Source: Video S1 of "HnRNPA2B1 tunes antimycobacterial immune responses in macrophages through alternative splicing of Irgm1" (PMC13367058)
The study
The authors examine alternative splicing in mouse macrophages during bacterial infection. One gene studied is Irgm1, an immunity-related GTPase made as two protein isoforms: Irgm1-long, with a 16-amino-acid N-terminal extension, and Irgm1-short, without it.

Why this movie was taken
To compare lysosome-related behaviour in immortalized bone marrow-derived macrophages (iBMDMs) stably overexpressing GFP (control, left panel), Irgm1-long (middle) or Irgm1-short (right). Cells were preloaded with LysoTracker Deep Red (shown green; a pH-sensitive dye for acidic compartments) and Hoechst (blue; nuclei), then infected with a non-pathogenic lab strain of E. coli expressing mCherry (red) at MOI 10, with a brief 10-min spin to synchronize infection. Live Airyscan confocal imaging, Z-projected, one frame about every 2 min; printed clock 0.00 to 58.08 minutes. It is not stated whether clock zero is the start or the end of the infection step. Scale bar 10 µm.

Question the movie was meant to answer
How do the LysoTracker signal and its overlap with mCherry E. coli behave over about an hour in each of the three cell lines, and do the lines differ?

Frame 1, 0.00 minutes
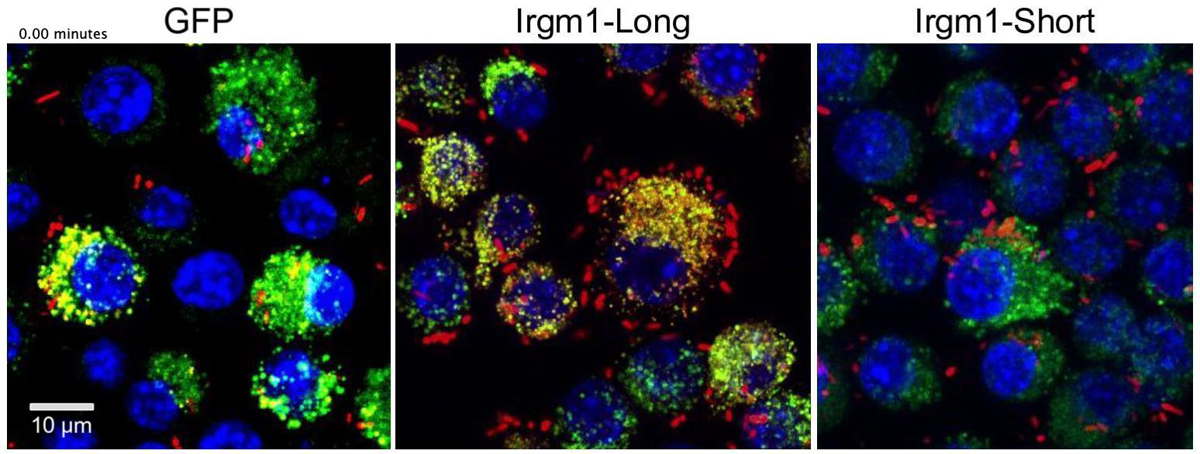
These macrophages engulf bacteria into phagosomes, which normally acidify as V-ATPases pump in protons and lysosomes fuse with them, delivering the hydrolases that kill and digest the cargo. LysoTracker, a weak base trapped by protonation, reports how much acidic compartment each cell holds. Irgm1 is a GTPase found in other work on Golgi, late endosomes and lysosomes [PMC2799677], so the experiment asks whether either isoform changes acidification or its meeting with *E. coli*.

At clock zero the bacteria have already reached the cells. Intact mCherry rods ring the large Irgm1-long macrophage and lie along the edges of others, probably mostly bound rather than engulfed, although a Z-projection cannot separate bacteria on a cell from those inside it. Acidic compartments already vary widely: some GFP controls are packed with LysoTracker vesicles while neighbours have almost none, and most Irgm1-short cells show a dim, fine signal. Many Irgm1-long cells, and at least one control, carry puncta positive in both channels and smaller than a rod. These could be lysosomes holding mCherry from bacteria digested earlier, since mCherry persists in lysosomes, or autofluorescent vesicles. Simple LysoTracker bleed-through is unlikely, because neighbours with as much LysoTracker have far less mCherry signal. Such differences exist at the start, so each line must be judged against its own baseline.

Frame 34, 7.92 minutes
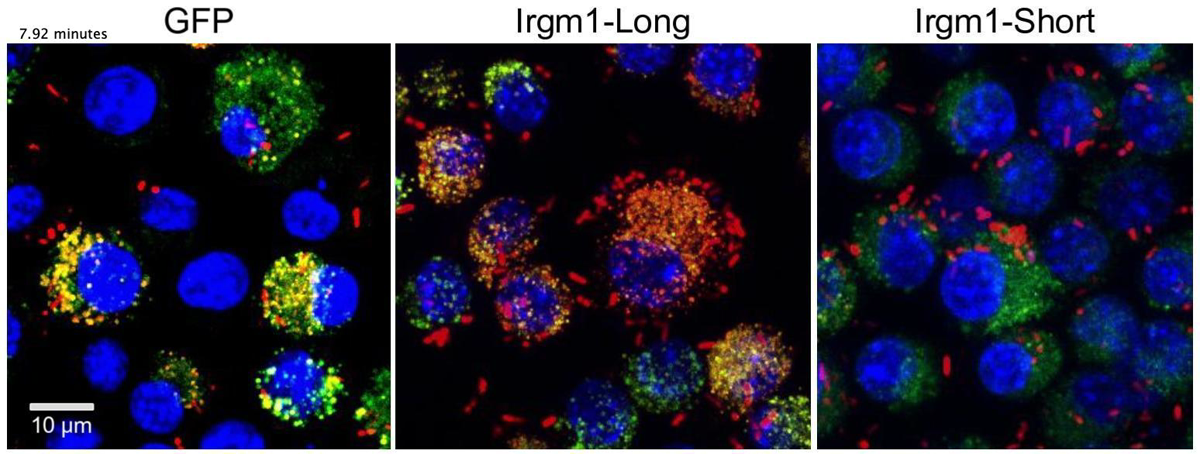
Acidic vesicles lose LysoTracker fast in the controls and in the mCherry-rich Irgm1-long macrophages. Vesicle-loaded controls lose roughly a fifth to a half of their signal, and the large Irgm1-long cell more than half. The vesicles stay in place and the decline is smooth, so this does not look like mass lysosome rupture or exocytosis. Loss follows vesicle content: Irgm1-long neighbours with little mCherry signal hardly dim.

Lysosomes could be losing protons, and with them the trapped dye, but repeated imaging would also bleach LysoTracker. Mixed Irgm1-long puncta keep about the same mCherry signal, so their shift to mCherry dominance is LysoTracker loss alone. Several controls also gain mCherry signal, one by about 70%. Fresh bacterial digestion explains that gain poorly, since puncta change together across whole cells. Dye photoconversion is possible, as other far-red dyes form shorter-wavelength products under illumination [PMC11543600]; release of mCherry from quenching is another guess.

In Irgm1-short, the large LysoTracker-rich cell loses about a quarter of its signal, while most neighbours stay level. These cells show few comparable mixed puncta, so the contrast may reflect what the vesicles already held rather than the isoform.

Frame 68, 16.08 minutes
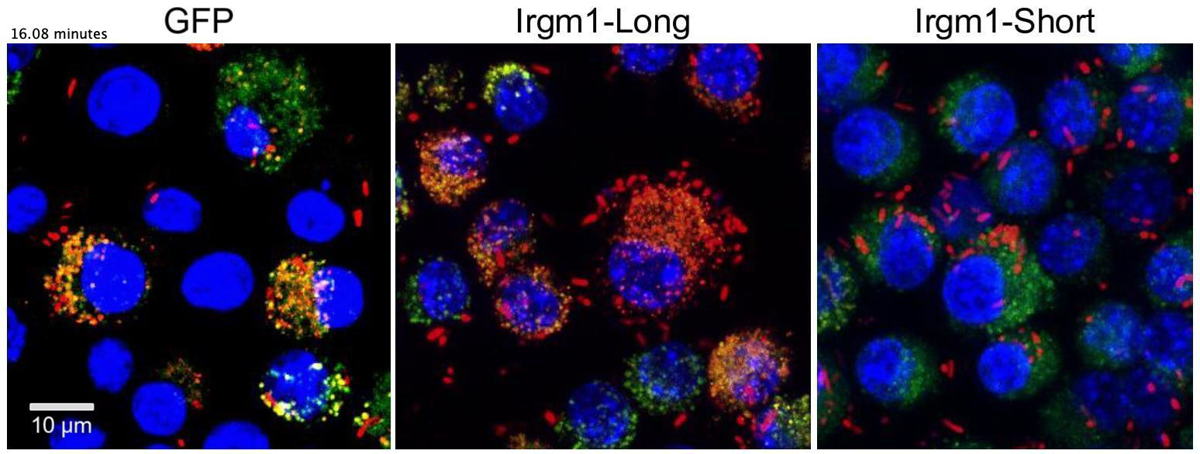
The three lines separate already. Controls and mCherry-rich Irgm1-long macrophages keep losing LysoTracker, with the large Irgm1-long cell down to about 30% of its starting signal. Several smaller Irgm1-short cells instead gain it, by roughly a third to two thirds over their starting level, while their large neighbour drifts down.

The mCherry signal in mixed vesicles is now nearly constant, so their continuing shift to mCherry dominance comes from LysoTracker leaving or bleaching, not from fresh delivery of digested bacteria. Across the Irgm1-long cells, those richest in mCherry at the start have lost most LysoTracker, whereas LysoTracker-rich cells with little mCherry keep over 80%. One large control loses half its LysoTracker without becoming mCherry-dominated, so content is not the only factor. The control with large vesicles looks resistant, but its brightest vesicles are saturated, which hides part of the loss.

Hoechst rises in nuclei of all three lines while LysoTracker moves in different directions. Dye uptake is probably continuing, and a single focus or detector drift cannot explain both.

Bacteria keep their rod shape in all three lines. Rods over the Irgm1-short cells do not clearly gain LysoTracker, so phagosome acidification is not evident, though strong mCherry could hide a weak signal.

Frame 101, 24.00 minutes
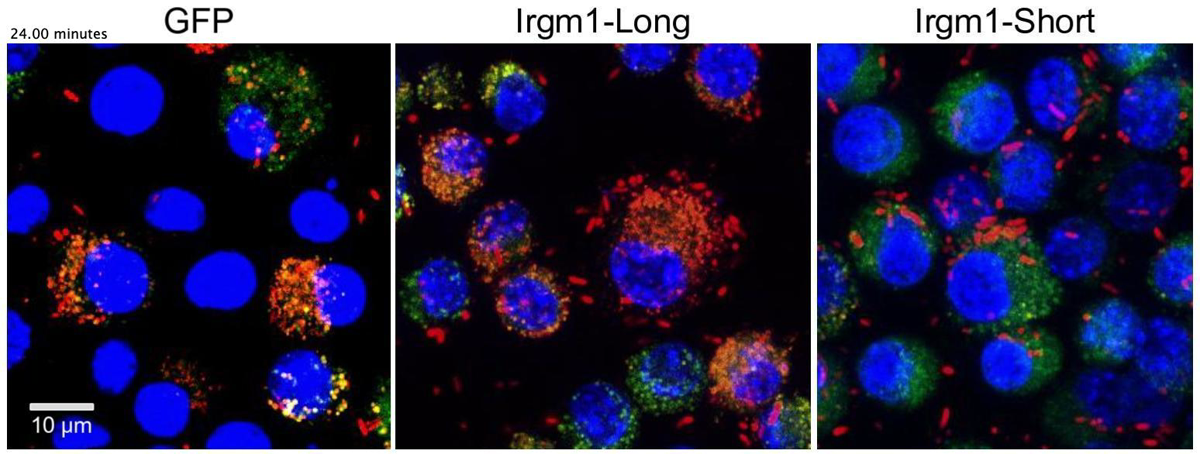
The controls continue to lose LysoTracker while the other two lines stop losing it. The control with large vesicles, still bright earlier, now shifts from LysoTracker-rich to mixed vesicles, and the two mCherry-dominated controls lose more than a third of what remained. In Irgm1-long, the large cell reaches its floor and levels off, and LysoTracker-rich cells with little mCherry begin to gain signal. A balance between dye entering and dye being lost or bleached would give such a plateau; panels may not share the same light exposure.

Many smaller Irgm1-short cells gain LysoTracker, one by about 40% in eight minutes, while the large cell holds steady. More acidic compartment, uptake of residual dye or rounding of the cells could each contribute.

Bacteria rearrange against the Irgm1-short cells. The cluster over the large one persists as distinct rods; those overlying its LysoTracker-positive cytoplasm look mixed, but projection alone could cause this. A round body positive for Hoechst and mCherry, glimpsed there earlier, is clear beside the cluster and then fades. It may be a bacterium rounding up or moving in and out of the imaged depth, and one object is not evidence of killing.

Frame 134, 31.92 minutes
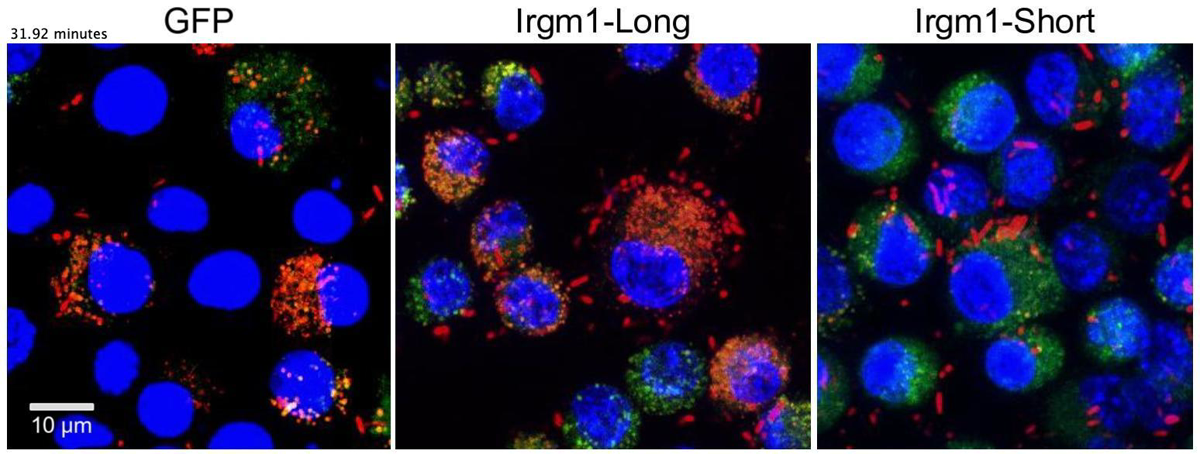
The lines now move in opposite directions. Controls still lose LysoTracker, and the large vesicles that stayed bright longest turn mostly mCherry-dominated. Most Irgm1-long cells regain a little signal, though the large one has barely begun. Several smaller Irgm1-short macrophages gain about another quarter, so they now hold roughly double or more of their starting LysoTracker.

The Irgm1-short gain appears both as haze and as brighter puncta, a few of them also mCherry-positive. Acidic vesicles may be concentrating dye or clustering. A small focus shift could resolve vesicles better, but sharper focus alone would not steadily raise whole-cell signal. The rise argues against strong bleaching in this panel, though its exposure may differ.

Bacteria keep moving over the Irgm1-short cells. The cluster reshuffles but stays as intact rods, so these are not being digested visibly, and the round body positive for Hoechst and mCherry returns and vanishes again beside it. A lone mixed rod over the LysoTracker-rich cytoplasm shortens, then turns and lengthens again, which fits tilting better than breakdown. Rods over two neighbouring nuclei shrink or vanish while others appear over an adjacent cell. Loosely bound or motile bacteria changing depth would explain this; killing is possible but not shown.

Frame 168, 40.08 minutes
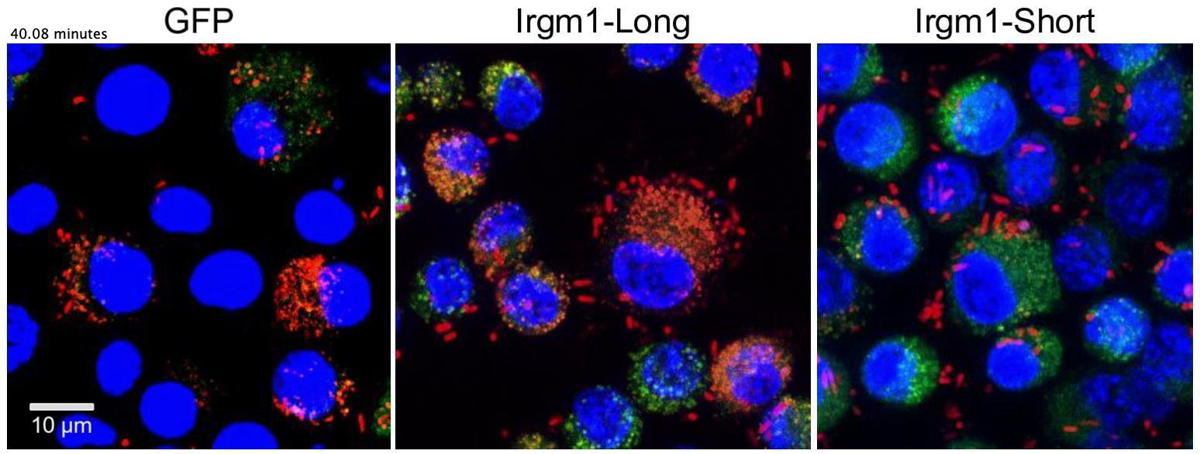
The Irgm1-short macrophages keep accumulating LysoTracker: several cells gain another 10–25%, their puncta become more distinct, and the brightest is now about three times its starting level. One neighbour instead loses its haze and keeps separate puncta. Irgm1-long cells stay nearly level in this interval.

The controls drift the other way. Their LysoTracker falls further, and mCherry puncta also fade in several cells, while one large control keeps its mCherry signal. Nearby rods in the same panel keep most of their brightness, so uniform mCherry bleaching is a poor explanation; slow degradation, vesicles leaving the imaged depth or fading of non-mCherry signal could contribute.

Bacteria redistribute over the Irgm1-short cells. The cluster on the large macrophage loosens into fewer rods and shorter pieces, while a new clump gathers in the gap beside the cell. Reorientation and detachment fit best, since intact rods persist and the clump forms away from LysoTracker. The round body positive for Hoechst and mCherry is again clear beside the cluster. Its repeated comings and goings there suggest changes in depth, if it is one object. It could be a damaged, rounded bacterium, as Hoechst probably enters permeabilized *E. coli* more readily, but its identity is unproven.

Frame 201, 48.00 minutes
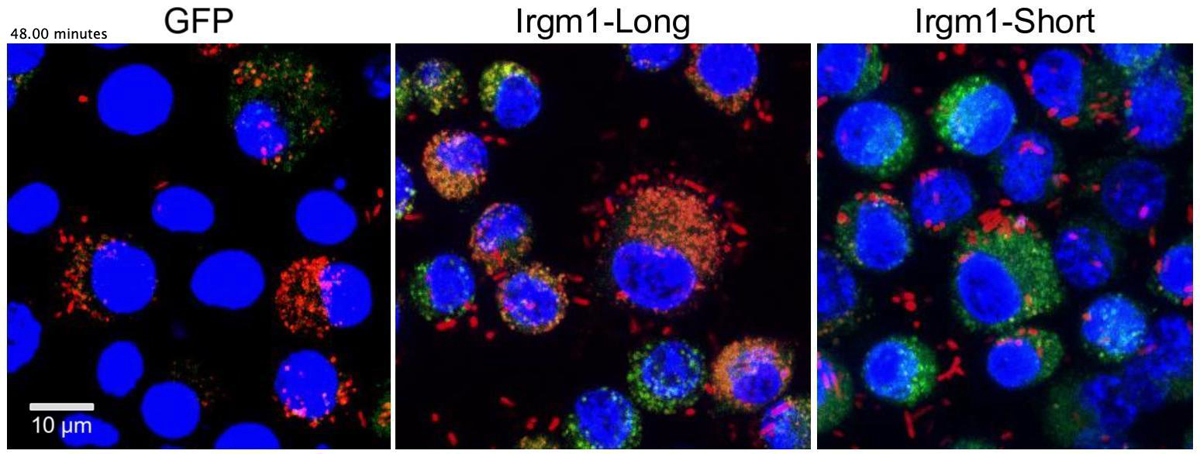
LysoTracker now recovers in most Irgm1-long macrophages too. The large cell gains about a quarter, mainly as an even signal through its cytoplasm while its vesicles stay no more distinct, so this looks less like re-acidified lysosomes than dye spreading through the cell or signal from other depths. Irgm1-short cells also gain modestly, including the large cell and the brighter one above it, where puncta sharpen. The controls are near their floor and lose only a little more, so the divergence widens because the other two lines rise.

The large Irgm1-short cell holds bacteria tightly at one edge through these eight minutes. The cluster that had loosened regathers into a packed bundle of rods, which stays put while the clump in the neighbouring gap splits, regroups and splits again. The edge bundle may be attached to the cell or caught in a membrane fold or phagocytic cup, while the gap bacteria are only loosely held. The rods nearest the LysoTracker-rich cytoplasm look mixed, but the main bundle does not, so its acidification remains unproven. The round body positive for Hoechst and mCherry persists beside it throughout and brightens, either held there for now or moving into better view.

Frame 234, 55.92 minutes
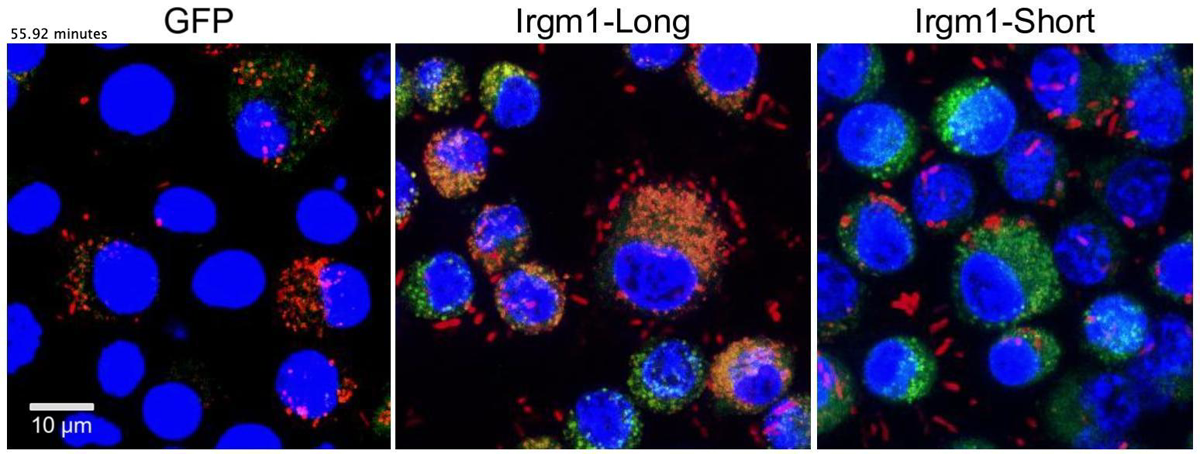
The large Irgm1-short macrophage gradually loses most of the bacterial bundle at its edge, leaving a small mCherry-positive knot and a few short pieces. LysoTracker where the rods were rises only slightly, in step with the surrounding cytoplasm, and mCherry resists acid, so detachment or movement out of the imaged depth fits better than digestion in newly acidified phagosomes. Uptake deeper into the cell remains possible. The round body positive for Hoechst and mCherry shrinks and disappears with the bundle, and a faint similar one shows beside the cell above; whether they are the same object is unknown.

Other bacteria hold position: rods over the nucleus of the neighbouring Irgm1-short cell, and a row at its edge, barely move, so these are probably firmly bound or internalized. Those in the gap disperse and regroup.

Irgm1-short cells keep or slightly raise their granular LysoTracker signal. Irgm1-long cells gain again, the large one by nearly a third, still mostly as diffuse cytoplasmic signal that leaves its nucleus as a clear shadow. Control LysoTracker is almost flat at its floor, while mCherry puncta keep thinning. One imaging drift common to all panels would not do this, though unequal exposure is not excluded.

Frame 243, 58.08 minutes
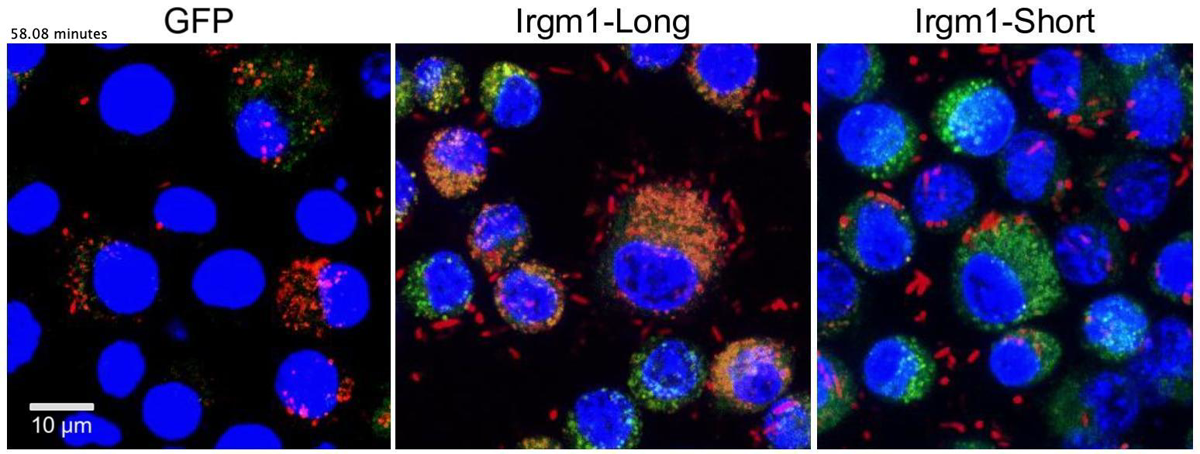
Little changes in the macrophages' acidic compartments over these last two minutes. Irgm1-short cells keep granular LysoTracker, Irgm1-long cells keep their mixed vesicles over a diffuse background, and controls keep sparse, mostly mCherry-positive puncta, so the divergence comes from slow drift rather than a late step.

The bacteria separate by attachment. In the gap between Irgm1-short cells, the clump opens into distinguishable rods and loose ones reposition, as expected of free or weakly held bacteria. Rods over the neighbouring nucleus and along cell edges barely move, so they are probably bound or internalized. The knot on the large Irgm1-short cell looks slightly fuller again, which supports changing depth or orientation over digestion.

Over the hour, LysoTracker falls to a small fraction in controls, falls and then partly recovers in Irgm1-long, and rises well above its start in several Irgm1-short cells, though the large one only returns close to it. Irgm1-short may help maintain or enlarge acidic compartments, but different baselines and vesicle contents, continued dye uptake, cell rounding, focus and bleaching remain alternatives. Intact rods persist without clear LysoTracker gain, so the movie does not establish faster phagosome acidification or killing in any line.

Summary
Macrophages bind bacteria and engulf them into phagosomes, which normally acidify through V-ATPase and fuse with lysosomes. LysoTracker, trapped by protonation, reports acidic compartments. At 0 minutes bacteria already contact all three lines, and LysoTracker load varies widely between cells. Some controls and many Irgm1-long cells also carry small puncta positive for mCherry.

By 16.08 minutes controls and mCherry-rich Irgm1-long cells have lost much of their LysoTracker and look mCherry-dominated. In Irgm1-long this is LysoTracker loss alone; several controls also gain mCherry signal by 7.92. Controls keep declining to about 15% of their starting panel signal, and many later lose mCherry puncta too. Irgm1-long reaches its minimum at about 16–24 minutes, then recovers by nearly half; in the large cell the recovered signal is mostly diffuse. Many smaller Irgm1-short cells rise from the start to two to four times their baseline, with clearer puncta, while the large one dips by about a third and recovers.

Rods persist in all lines. Around Irgm1-short cells they gather, disperse and reposition, but projection cannot separate bound from engulfed bacteria, and none is clearly seen being digested.

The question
The movie answers this partly. LysoTracker falls steeply in controls (0.00 to 58.08), falls then partly recovers in Irgm1-long (0.00, 16.08–24.00, 58.08), and ends above its start in Irgm1-short (0.00 against 58.08). Overlap is strongest in small puncta of controls and Irgm1-long cells, present at 0.00 before much time in view has passed; the balance then shifts toward mCherry as LysoTracker drops. Irgm1-short cells show few mixed puncta and some mixed rods, which projection could explain. The lines therefore differ here, but unequal baselines and vesicle contents, continued dye uptake, bleaching, focus and few cells prevent attributing this to an isoform. In other work, Irgm1 loss in interferon-treated cells impairs acidification of lysosomes coated by effector IRG proteins [PMC4837601], so a lysosomal effect is plausible. Faster phagosome acidification or killing is not shown.

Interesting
1. Several Irgm1-short cells gain LysoTracker from early on (0.00, 16.08, 31.92, 58.08), while controls lose it. Acidic compartments may be growing or acidifying, or cells may be taking up residual dye or rounding. Confidence is high for the rise, low for the cause. Test with ratiometric pH probes, washed dye, uninfected controls and bafilomycin.

2. Mixed puncta smaller than rods fill some control and Irgm1-long cells at 0.00, while neighbours lack them. Among the Irgm1-long cells, those richest in mCherry lose most LysoTracker by 16.08. The puncta could be lysosomes holding earlier bacterial debris, or autofluorescent vesicles, so loss may depend on vesicle content more than isoform. Confidence is high that they exist, moderate for the link, low for identity. Test with uninfected cells, non-fluorescent *E. coli*, single-dye controls and LAMP1 staining.

3. Hoechst brightens in nuclei of all three lines. Control nuclei start brightest and lose most visible chromatin texture by 16.08–31.92; many Irgm1-long and Irgm1-short nuclei follow by 40.08–58.08, though some keep texture. Continuing uptake or reduced efflux is likely, and saturation explains the lost texture without any chromatin change. Confidence is high for the brightening, low for its cause. Test with unsaturated raw intensities, a dye-efflux inhibitor, a viability dye and H2B-tagged chromatin.

